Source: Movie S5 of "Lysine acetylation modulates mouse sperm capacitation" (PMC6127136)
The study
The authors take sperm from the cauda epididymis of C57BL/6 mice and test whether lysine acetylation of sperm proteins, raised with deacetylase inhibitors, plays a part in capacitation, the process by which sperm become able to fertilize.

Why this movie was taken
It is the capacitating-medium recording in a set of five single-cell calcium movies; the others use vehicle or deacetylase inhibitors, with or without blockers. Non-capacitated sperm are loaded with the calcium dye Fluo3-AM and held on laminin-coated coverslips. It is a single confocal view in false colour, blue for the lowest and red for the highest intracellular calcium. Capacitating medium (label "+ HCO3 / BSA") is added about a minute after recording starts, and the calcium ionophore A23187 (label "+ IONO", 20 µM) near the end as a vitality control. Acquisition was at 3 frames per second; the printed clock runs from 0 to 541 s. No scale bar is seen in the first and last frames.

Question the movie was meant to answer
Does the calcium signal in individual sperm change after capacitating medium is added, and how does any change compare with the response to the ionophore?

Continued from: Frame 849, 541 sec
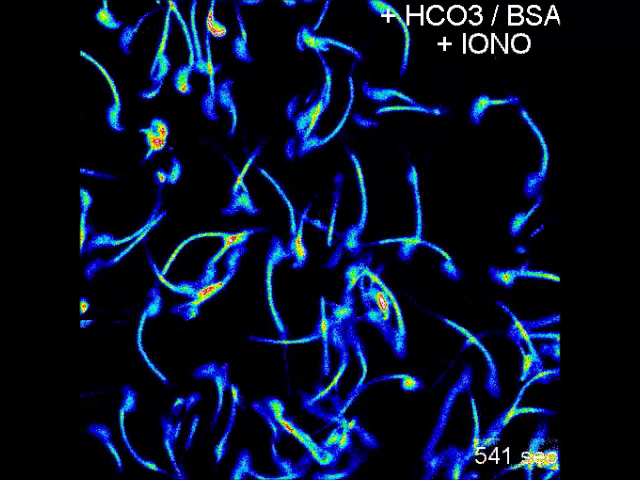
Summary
Cauda sperm keep resting calcium low with pumps and exchangers. In other work, bicarbonate activates adenylyl cyclase and PKA, and albumin triggers calcium entry through CatSper, starting in the principal piece (PMC2775032). At 0 s, Fluo3 signal showed mostly faint head crescents, with a few cells already bright. Medium was labelled at 54 s, and heads had not changed by 67 s. A small gain followed by 90 s and levelled off; then from about 140 s most heads brightened steadily, reaching a plateau near 260 s, typically about 60% above rest, that eased only slightly by 494 s. A minority became much brighter, mostly in midpieces, although many tail changes after 300 s came from cells tilting through focus. The cell that saturated from about 227 s was already the brightest before the medium. A23187 was labelled at 459 s. Calcium rose from about 500 s, was widespread by 511 to 514 s and was still climbing in many midpieces at 541 s, as movement waned.

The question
Largely answered for this recording. Calcium signal changes after capacitating medium: by 242 s about 95% of resolved heads exceed the level that nine in ten stayed below before it, while strong rises occur in a minority at different times. The ionophore response is larger and faster once it begins, more than doubling the field's signal in about 40 s, and it lights midpieces far more than heads, so most cells could report more calcium. The paper's vehicle recording shows no rise between addition and ionophore, yet responds to ionophore, which supports the medium as the cause. Caution remains: there is one recording per condition, the vehicle field is sparser and dimmer, dark-end clipping in the false colour can exaggerate relative gains, and crescents filling into whole heads could partly be a focus change. A rise in calcium also does not by itself show that these sperm became capacitated.

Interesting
1. Midpieces often signal more strongly than heads, both in single responders (355 s) and after ionophore (541 s). Mitochondria may take up calcium, or the midpiece may hold more dye. The pattern is clear, its cause uncertain. A ratiometric dye, a mitochondrial calcium sensor and a mitochondrial uncoupler would separate these.

2. One sperm brightened in the head by 149 s and in the proximal flagellum by 160 s, opposite to the tail-to-head spread, within about three seconds, reported for albumin (PMC2775032). Release from a store near the neck is possible. My confidence is low, because it is one cell and it pivoted. Faster imaging of firmly held sperm, with CatSper-null cells and store depletion, would test this.

3. The upper-right midpiece, bright from about 333 s, did not brighten with A23187; it had faded slowly since about 355 s and is somewhat dimmer still at 541 s. Its calcium may already have been near maximal, or its dye heavily loaded or leaking; focus may also contribute. My confidence is moderate for the lack of rise and low for the cause. A viability dye, a calcium-insensitive reference dye and final calibration with ionophore then EGTA would test this.

